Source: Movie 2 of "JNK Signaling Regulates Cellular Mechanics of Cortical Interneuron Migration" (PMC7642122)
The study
The authors culture explants of mouse embryonic (E14.5) medial ganglionic eminence (MGE), where cortical interneurons are born, on a layer of dissociated cortical cells. They film the interneurons that leave the explant and test what the kinase JNK does in their migration, using a drug or gene deletion.

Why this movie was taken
It is the drug-treated recording, paired with a vehicle (DMSO) control movie. SP600125 (20 µM), a pan-JNK inhibitor, was added just before imaging; it reaches all cells in the culture. MGE cells carry Dlx5/6-Cre-IRES-EGFP, so interneurons are GFP-positive (shown in grey); the cortical feeder cells lack the transgene. Confocal z-series, 20× objective, every 10 min for 12 h, with the field placed at the distal edge of interneuron outgrowth. Two clips play in sequence: the plain recording, then the recording with three interneurons tracked, track colour giving time (blue early, red late). Clock in h:min:s; scale bar 50 µm.

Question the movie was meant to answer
How do interneurons move from the explant into the field over 12 h with the JNK inhibitor present, and what paths do individual cells take?

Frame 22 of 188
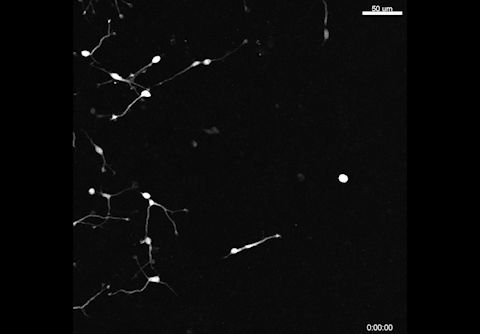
These are young cortical interneurons leaving the MGE and crossing a lawn of cortical cells, which carry no transgene and so stay invisible. GFP fills each Dlx5/6-lineage cell, showing its soma and processes. In other work, such neurons move in two alternating steps: a leading process extends and branches, its growth cones sampling the surroundings, and a swelling containing the centrosome and Golgi moves into it. The nucleus then jumps forward, pushed by actomyosin at the rear and pulled by microtubules, and one branch is kept as the new heading. JNK phosphorylates microtubule regulators such as doublecortin, so blocking it could disturb branching, nuclear jumps or steering. Because SP600125 also reaches the feeder cells, an effect need not arise within the interneurons.

At time zero the drug has only just been added, so these shapes largely reflect earlier migration. Most cells lie on the presumed explant side, with sparse pioneers ahead. Several have forked processes tipped by probable growth cones. One pioneer has a soma at one end and a thickened process pointing outward, probably primed for a nuclear jump. Other processes point sideways or back, so headings are already mixed. The round, process-free cell farthest out may be dying or unattached. Movement cannot yet be judged.

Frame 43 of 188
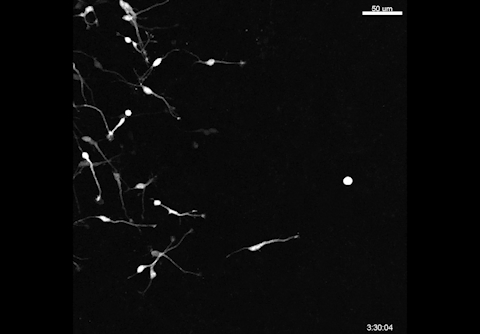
With the inhibitor present, the interneurons still branch, form swellings and jump their nuclei, but individual cells turn this into very uneven travel. The outer pioneer's nucleus advances roughly 30 µm in the first 70 minutes, as its primed shape suggested, then slips back about 9 µm by 2:20 and only regains that by 3:30. Its rear process thickens and lengthens while the front one thins and the nucleus slides rearward; then the front process swells again, probably a brief loss of front-rear polarity. The upper pioneer forks and replaces its leading process, yet its soma barely moves, so sampling by branches can run without nuclear advance.

Nearer the explant, one nucleus joins its swelling by 1:50, then follows a new swelling outward by 3:30. Another cell there gains about 60 µm, mostly in short bursts. A neighbour heading back keeps a rounded soma behind its swelling for over an hour and a half, suggesting that the rear push or microtubule pull is not engaging. More cells arrive from the explant, but the gap ahead stays sparse. Pauses are normal in such neurons, so blaming JNK loss needs the control. The round cell only drifts, supporting the unattached or dying reading.

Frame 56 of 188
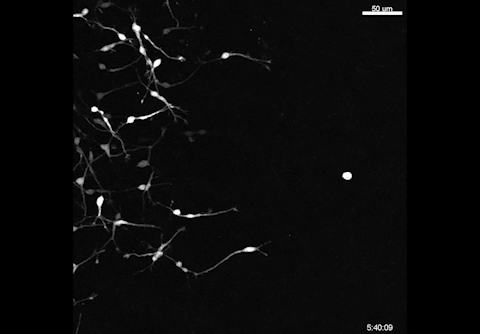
With the inhibitor present for over five hours, the interneurons can still move their nuclei, but some lose or switch their heading, so motility and progress come apart. The outer pioneer's rear process thickens and lengthens toward the explant while its front process shortens to a small fork, yet its nucleus shifts only about 10 µm back and stops. Its polarity is therefore contested, and a reversal would need the nucleus to follow. The neighbour that was heading back does reverse: between 4:10 and 4:30 it sends a strong process outward, and by 5:00 its old leading process is gone. Probably microtubules and the centrosome reorient toward the newly favoured branch.

A third cell works through the usual steps: its nucleus jumps about 17 µm into its swelling between 3:50 and 4:10, then pauses as a new swelling forms ahead. The upper pioneer, stalled until 5:00, advances about 16 µm in 40 minutes. Nuclear movement therefore still works in these cells, though not necessarily at a normal rate. Unstable heading is one candidate limit, although such neurons also invert polarity in other work, the trailing process becoming the new leading one (PMC4396449).

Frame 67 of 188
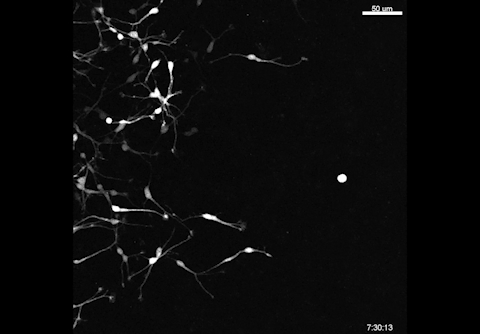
With JNK inhibited for over seven hours, interneurons still couple branch choice to nuclear movement. The cell nearest the outer pioneer pauses behind its swelling while its leading process forks; it has mostly dropped the upper branch by 6:50, then its nucleus jumps about 20 µm by 7:10 and follows the kept branch. The upper pioneer's nucleus, nearly still until 6:50, jumps about 25 µm in the same 20 minutes; one branch then shrinks to a stub. Nuclear movement thus still works in these cells and is released in bursts.

Headings still change. A bright cell nearer the explant grows a side process outward and loses its other branch by 6:50, turning sharply; another swaps its leading branch between 6:50 and 7:30.

The outer pioneer remains undecided: its rear swelling persists, but its nucleus does not follow and its front process regrows from about 7:20, so polarity is unresolved, probably from competition between two ends. Elsewhere, one soma advances into a knot of crossing processes and stalls, perhaps through contact with neighbours.

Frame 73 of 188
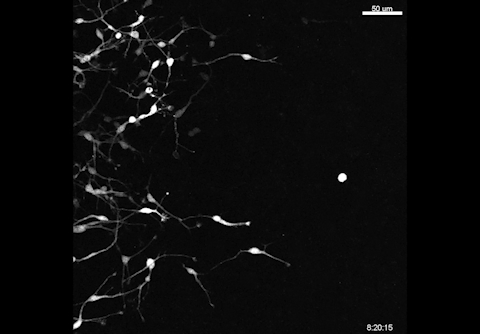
With JNK inhibited for over eight hours, interneurons still complete full migratory cycles, but the pioneers' headings keep shifting. The outer pioneer now resolves its competing ends: its rear swelling disappears and its front process lengthens about 25 µm outward, although the nucleus gains only some 7 µm. The upper pioneer goes the other way. It forks by 8:00, then its front process collapses to a short fork while the rear one extends and the nucleus slips slightly back, perhaps an early reversal.

Nearer the explant, a bright cell travels nearly 40 µm in 50 minutes. Its leading process then shortens as side branches sprout, so resampling overlaps with nuclear advance. A neighbour waits behind its fork, then its nucleus jumps about 12 µm toward a sideways branch between 8:10 and 8:20.

In the knot, radiating processes retract and bead, and one soma rounds around a dark hollow among fragments, probably dying. Drug toxicity, light damage and ordinary culture death cannot be distinguished here.

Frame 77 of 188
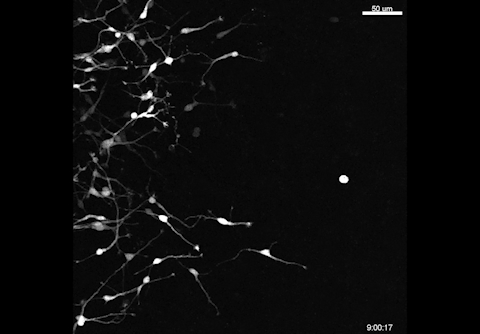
With JNK inhibited for nine hours, the two pioneers that wavered have committed to opposite directions. The upper pioneer completes the reversal I suspected: its rear process thickens into a swelling, its nucleus moves about 15 µm back and its old front thins. The outer pioneer extends its front process and its nucleus follows by about 14 µm, mostly after 8:40. Nuclear transport thus follows whichever end wins, probably through reoriented microtubules.

Branch replacement is equally active. The bright cell that was resampling picks a diagonal heading by 8:40, then nearly doubles that process to about 55 µm in 20 minutes. Above the knot, a stationary cell withdraws its downward process while growing one outward, so steering can precede nuclear movement. At the upper edge another cell advances about 30 µm, ahead of many neighbours.

My reading of the knot was too bleak: one bright cell there regrows branches with probable growth cones, although a nearby beaded process is breaking up, consistent with local degeneration.

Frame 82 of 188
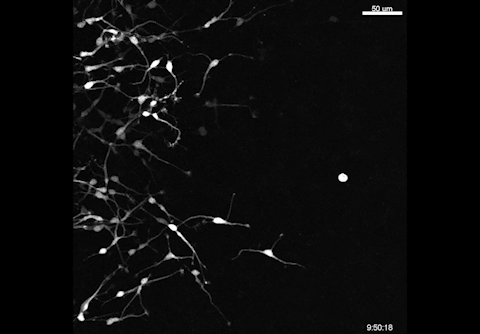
With JNK inhibited for almost ten hours, interneurons still carry their nuclei well along a stable process, but they differ in which way they go. The upper pioneer confirms its reversal: its nucleus creeps until about 9:30, then moves over 20 µm into the rear swelling by 9:50, leaving its old front as a thin trailing process. Two cells at the upper edge instead advance nearly 30 µm outward, and the bright diagonal cell keeps its heading, its nucleus gaining about 16 µm behind a lengthening process.

The outer pioneer and its nearest neighbour stall while each lengthens a side branch, the neighbour's by nearly 20 µm. Resampling therefore continues without nuclear transport, probably as microtubules invade competing branches.

Above the knot, the outward choice I reported did not hold: that cell regrows a downward process and its soma elongates into it. Within the knot, one cell extends a long curved process while another's new process thins and beads, suggesting failed regrowth or degeneration.

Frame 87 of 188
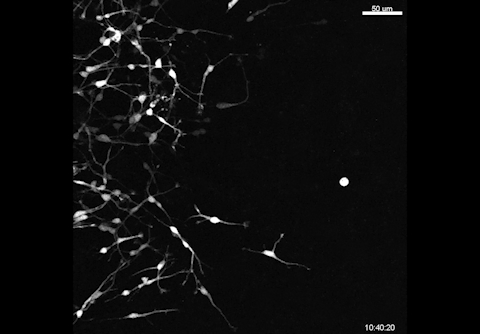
With JNK inhibited for more than ten and a half hours, interneurons still extend a process and then bring the nucleus after it, but leading processes remain easily replaced. At the lower edge, one cell lengthens its process by 10:20 and its soma follows about 27 µm, fastest late on; the long-process cell nearby creeps, then jumps about 15 µm in the last ten minutes. The bright diagonal cell instead sends a swelling some 23 µm ahead while its nucleus barely moves, so nuclear transport lags, probably only for now.

Below the knot, a cell loses an outward process of about 70 µm as its soma turns upward. A dim cell farther out redirects its process sharply upward, with its soma following only about 15 µm. The upper pioneer's reversal slows. The outer pioneer stays put, and its neighbour withdraws its side branch and forks at the rear: extending a side branch did not commit it to a new heading.

In the knot, a process breaks into separate beads, strengthening the degeneration reading.

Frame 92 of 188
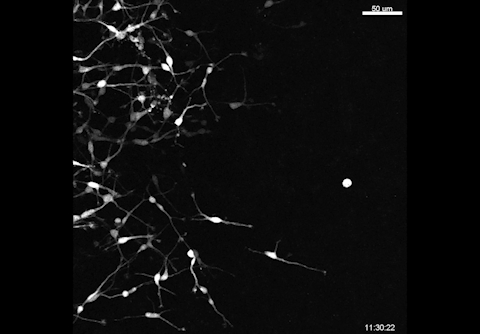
With JNK inhibited for over eleven hours, interneurons still complete nuclear jumps, but a jump often ends in a new choice of branch. The lag in the bright diagonal cell was temporary: its nucleus moves about 25 µm into the swelling by 10:50, then nearly stops. A bright cell in the knot jumps about 20 µm in the same ten minutes, then sprouts a side process near its soma by 11:00. By 11:20 this has replaced the downward process, which thins to fragments, probably as microtubule support shifts between branches.

The dim outer cell's upward turn did not hold: it extends an outward branch of about 45 µm, its soma advances 16 µm and the old process fades. The lower-edge cell also swaps its leading process after an early advance. The outer pioneer lengthens its front by about 20 µm while its nucleus barely moves.

Above the knot, another cell or thick process breaks into beads from 11:00, suggesting degeneration at a second site.

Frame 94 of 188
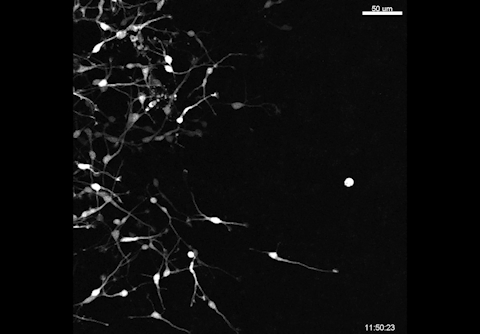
With JNK inhibited for almost twelve hours, interneurons still jump their nuclei quickly, while the pioneers extend processes without much nuclear advance. A lower cell had its nucleus waiting behind a swelling. It creeps until 11:40, then moves about 18 µm and merges with the swelling by 11:50. A bright cell entering from the explant side advances over 20 µm in the same ten minutes, again suggesting burst-like release of a working nuclear motor.

The bright knot cell keeps its new branch, lengthening it about 18 µm to a probable growth cone. Its soma barely moves, but the process base thickens, so the cell is probably primed for another jump. The outer pioneer favours its front too: that process gains about 14 µm as its side branch fades, yet the nucleus hardly follows. Its neighbour instead shortens its front slightly and sprouts a small branch nearby, so its heading remains open. The beaded fragments in the knot persist, supporting degeneration there.

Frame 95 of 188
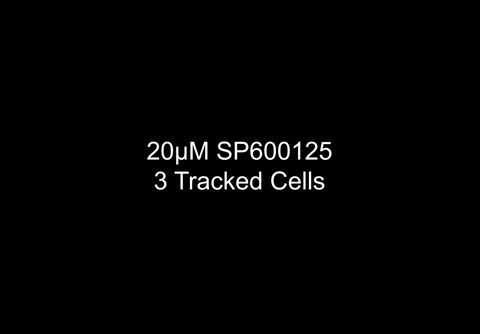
The interneurons show nothing new here: the first recording has ended at 11:50, and a title card introduces the same 12 hours of JNK inhibition with three cells tracked. The cells' disappearance is therefore an edit, not a response.

The plain recording leaves these interneurons still able to branch, form swellings and jump their nuclei, but with frequent stalls, branch swaps and some reversals. The soma tracks can now test whether that activity adds up to travel: a long path with little net gain would point to unstable heading, while a short path would point to weak or infrequent nuclear jumps. The visible jumps show only that nuclear movement works, not that its speed or frequency is normal; that needs the DMSO control. Three chosen cells may not represent the population, and their tracks cannot separate JNK loss inside interneurons from effects on the feeder cells.

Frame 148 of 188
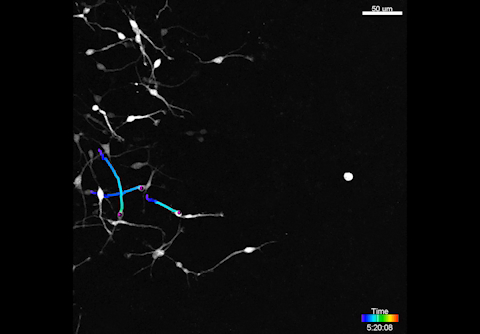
With JNK inhibited for 5 h 20 min in this replay, the three tracked interneurons have each held a fairly steady course, but not a shared one. Two travel outward from the explant side, with net gains of about 64 and 46 µm; the third curves sideways along the outgrowth edge for about 87 µm, later crossing the first cell's path. Cells using the same patch of feeder layer in different directions suggests that this patch alone does not set heading.

Each path is only slightly longer than its net gain, so unstable heading, one candidate limit, does not limit these three cells so far. Their time-coded tracks instead indicate slow starts and bursts: the outermost tracked cell lingers, then covers about 30 µm late, fitting the jump near 4:00. It now has a swelling ahead of its soma, probably priming another jump. The first cell appears to have paused after an early run, its forked process bending sideways, so a turn may follow.

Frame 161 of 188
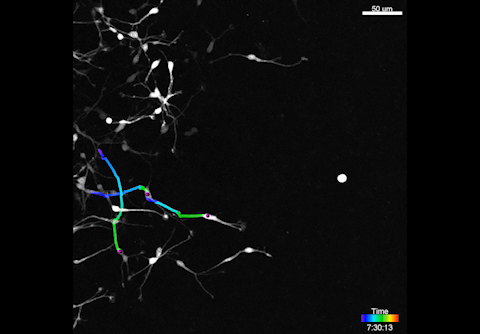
The tracked interneurons show that, with JNK inhibited, long pauses followed by nuclear bursts limit travel more than wandering does. The outermost tracked cell stays put for about 90 minutes behind the swelling that seemed to prime it. Its leading process forks, one branch is lost by 6:50, and its nucleus then jumps about 20 µm by 7:10 and 13 µm more by 7:30. Nuclear movement probably waited until one branch was stabilised, perhaps by microtubules.

The sideways cell keeps its course in shorter bursts, about 20 µm between 6:00 and 6:30 and 13 µm around 7:00, bringing its net gain to about 130 µm. The first cell makes the turn I expected, but away from its prominent upward branch: after stalling for over an hour, its soma creeps only about 11 µm along the new heading.

All three paths remain nearly as long as their net gains, so the reversals in the pioneers do not represent every cell. Whether these pauses are unusually long needs the DMSO tracks.

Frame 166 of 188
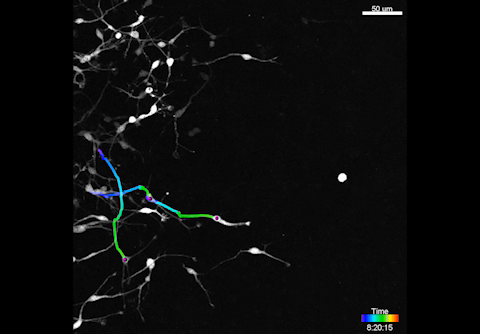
With JNK still inhibited, the tracked interneurons now mostly creep, so bursts are not their only mode of travel, as my last note implied. The outermost cell's nucleus gains about 12 µm in small steps over 50 minutes while its forked front resolves into one thick process. Choosing a branch therefore did not trigger an immediate jump this time, though 10-minute sampling could blur several small steps together.

The sideways cell covers about 12 µm by 7:50, bending slightly outward, then stops for half an hour. By 8:20 it appears to hold both its downward process and a long outward one, probably sampling a new heading while the nucleus waits. The first cell creeps only about 6 µm along its new course.

The untracked bright cell crossing the same patch moves nearly 40 µm meanwhile, so neither the bath-applied inhibitor nor the local feeder layer imposes one speed on all cells. The tracked three underrepresent this variation.

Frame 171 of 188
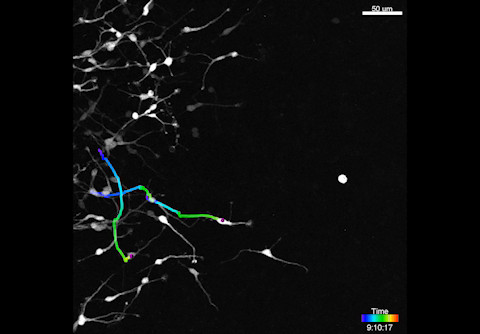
With JNK still inhibited, the sideways cell chooses a new branch and turns sharply, by roughly a right angle, out into the field. At 8:20 it held both a downward and an outward process, as I suspected; the downward one then fades as the nucleus shifts about 9 µm into the outward process, mostly from 8:50. Probably microtubules and the centrosome reoriented before the nucleus followed. The new heading gains outward ground but also runs back along the edge, so the step adds nothing to the cell's distance from its start: its track no longer runs straight, although the turn does point away from the explant.

The outermost cell gains about 7 µm by 8:40, then stalls; by 9:10 a thin side branch rises from its front, so resampling returns after its fork had resolved. The first cell creeps only about 3 µm by 9:00, and its marker is missing at 9:10 although a soma remains there.

The untracked bright cell advances about 23 µm by 8:50, then its soma waits while the leading process keeps lengthening, showing the two steps separated in time.

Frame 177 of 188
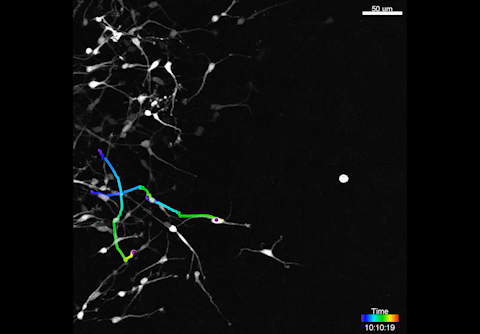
With JNK still inhibited, the outermost tracked interneuron now loses ground: its nucleus slides back about 8 µm, mostly after 9:50, while its front tip holds its place and the side branch persists. Its front-rear polarity therefore looks kept; more likely the pull on the nucleus has slackened, although an early reversal is possible. Its path, like the sideways cell's, no longer translates fully into net gain. The sideways cell creeps about 5 µm along its new heading, and the first cell stays put.

Untracked cells remain capable of more. A dim cell below the knot separates from a neighbour and travels roughly 45 µm, fastest before 9:40, behind a long outward process. The bright diagonal cell gains about 17 µm and forks at its front by 10:10.

In the knot, one cell's process breaks into beads and its soma shrinks, strengthening the degeneration reading, yet a cell above grows a process some 45 µm down past it, so this damage is not uniform among neighbours.

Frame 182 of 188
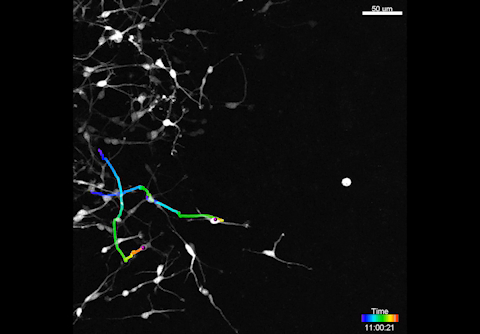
With JNK still inhibited, the tracked interneurons continue to separate movement from net travel, while nearby cells fire strong nuclear jumps. The outermost tracked cell slips back only about 3 µm more and its front tip holds, but it loses the side branch near its front as a new process sprouts from its rear at about 10:20, forming a rear fork by 10:30. That weakens my view that its polarity was simply kept: the rear is now being sampled, although the nucleus has not committed to it.

The sideways cell waits until 10:40, then shifts about 15 µm along its new heading, most of it in ten minutes. This carries it outward, but also back along the edge, so its distance from the start stays near 138 µm. The first cell remains parked.

The untracked diagonal cell forms a swelling by 10:30, then its nucleus jumps about 26 µm into it by 10:50, so the tracked cells' stalls are not a culture-wide loss of nuclear movement. Above the knot, the cell with the downward process adds outward branches about 30 µm long as its soma advances about 10 µm.

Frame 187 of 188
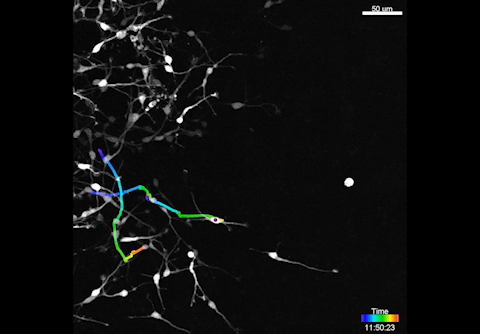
With JNK still inhibited, the tracked interneurons end this interval stalled, each separating exploration from nuclear movement. The outermost tracked cell holds its soma and front almost in place while its rear branch grows about 20 µm back and sideways. Its rear sampling therefore goes on without a reversal. The sideways cell gains only about 3 µm, its marker missing from 11:20 although its soma stays at the end of the track, and the first stays parked.

Roughly, the three cells end 79, 93 and 138 µm from their starts. Only the sideways cell's path, near 190 µm, greatly exceeds its net gain, so pauses and one sharp turn cost these cells more than continual wandering. Whether JNK loss causes either still needs the DMSO tracks.

Untracked neighbours keep remodelling. The outer pioneer's side branch shrinks to a short stub by 11:30 and its front extends about 35 µm, while its nucleus advances only about 5 µm. The knot cell drops its downward process, its soma shifts about 16 µm mainly by 11:20, then waits as the new process lengthens, so steering and nuclear transport remain loosely coupled.

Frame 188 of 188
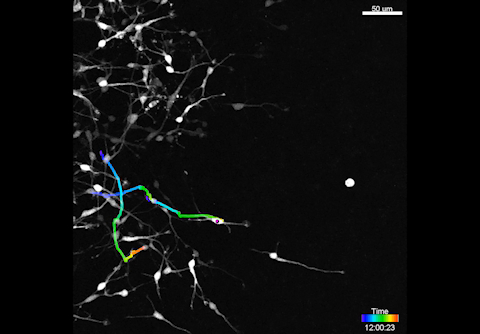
The last ten minutes, to 12:00, again show that with JNK inhibited an interneuron can pull its nucleus quickly into a swelling while neighbours only extend processes. The bright diagonal cell, its rounded soma parked behind its swelling since about 11:00, moves about 12 µm into it and elongates. A cell in the crowded upper group appears to advance 15–20 µm into its thickened process, and another near the explant gains about 10 µm. These probably reflect actomyosin contraction behind the nucleus and microtubule traction ahead, so both can still engage after 12 hours in the drug.

The outer pioneer and the bright knot cell each lengthen a leading process by about 10 µm without moving the nucleus; the jump I expected from the knot cell's thickened base has not followed.

The tracked cells stay nearly parked. The outermost cell's long rear branch fades, arguing against reversal. Unequal timing between exploration and nuclear transport is clear here, but attributing it to JNK loss needs the DMSO movie.

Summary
Interneurons from the MGE explant cross an unlabelled cortical feeder layer in two steps: the leading process branches and forms a swelling, then the nucleus moves into it. With JNK inhibited, both steps persist for 12 hours, but they are loosely timed and headings change. The outer pioneer advances about 30 µm by 1:10, slides back about 9 µm, then stalls with competing front and rear ends; its front regrows from about 7:20 and it ends some 50 µm from its start. The upper pioneer gets about 55 µm out, then reverses from about 8:20, its nucleus following a new rear swelling until it ends only some 10 µm from where it began. Other nuclei jump 15–30 µm within 10–20 minutes, some as late as 12:00, so nuclear movement still works, probably through actomyosin and microtubules. More cells enter from the explant, yet the territory ahead stays sparse. Among crossing processes, some bead and break while neighbours keep growing. The three tracks point mainly to long pauses, with one sharp turn.

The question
The movie answers the descriptive question for individual cells, but only partly for the population. Interneurons enter from the explant side and advance in bursts, creeping steps and long pauses. The tracked cells are last about 79, 95 and 138 µm from their starts, each with a pause of 100 minutes or more. Two travel mainly outward. The third goes sideways, then turns outward by roughly a right angle after 8:20, so its path reaches about 190 µm. Frames 148–188 show these paths; frames 77–94 show untracked reversals and jumps. Two markers end early, at 9:00 and 11:10, though both somata remain. In the paired DMSO movie, the three tracked cells get about 240–400 µm from their starts, two of them within nine hours, and interneurons fill the field. Shorter net travel with the inhibitor is therefore clear in this pair. One field per condition, hand-picked cells and a denser start in the control limit this, and a late pause of over two hours occurs in one control cell too. SP600125 reaches all cells and can act independently of JNK (PMC4200863), so the pair alone does not place the effect in interneuron JNK.

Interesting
1. Process growth and nuclear movement separate. From 9:00 to 12:00 the outer pioneer's front tip gains nearly 50 µm, its nucleus about 10 µm. The centrosome may fail to stay in the front process: in the companion centrosome movie, treated cells carry it into the trailing process. Rear contraction may also be weak. The observation is firm, the mechanism speculative. Film centrosome and myosin reporters together after interneuron-only Jnk deletion; the companion captions report slower nuclear movement with the drug but faster after gene deletion, so the two need separating.

2. The upper pioneer's rear swells before its nucleus reverses, suggesting that the swelling sets direction. I am fairly sure of the order, but it is one cell, and untreated neurons also invert polarity (PMC4396449). Track centrosome and microtubule tips at shorter intervals, and cut one process by laser to see whether the nucleus follows the survivor.

3. Degeneration appears patchy: processes fragment beside growing neighbours from about 8 hours. A similar patch of beaded fragments appears late in the DMSO movie, so the drug is not needed for it; local contact, light or ordinary culture loss could explain it. Fragmentation is clear, cell death only probable. Add caspase and membrane-integrity dyes, comparing drug, DMSO and unilluminated cultures.

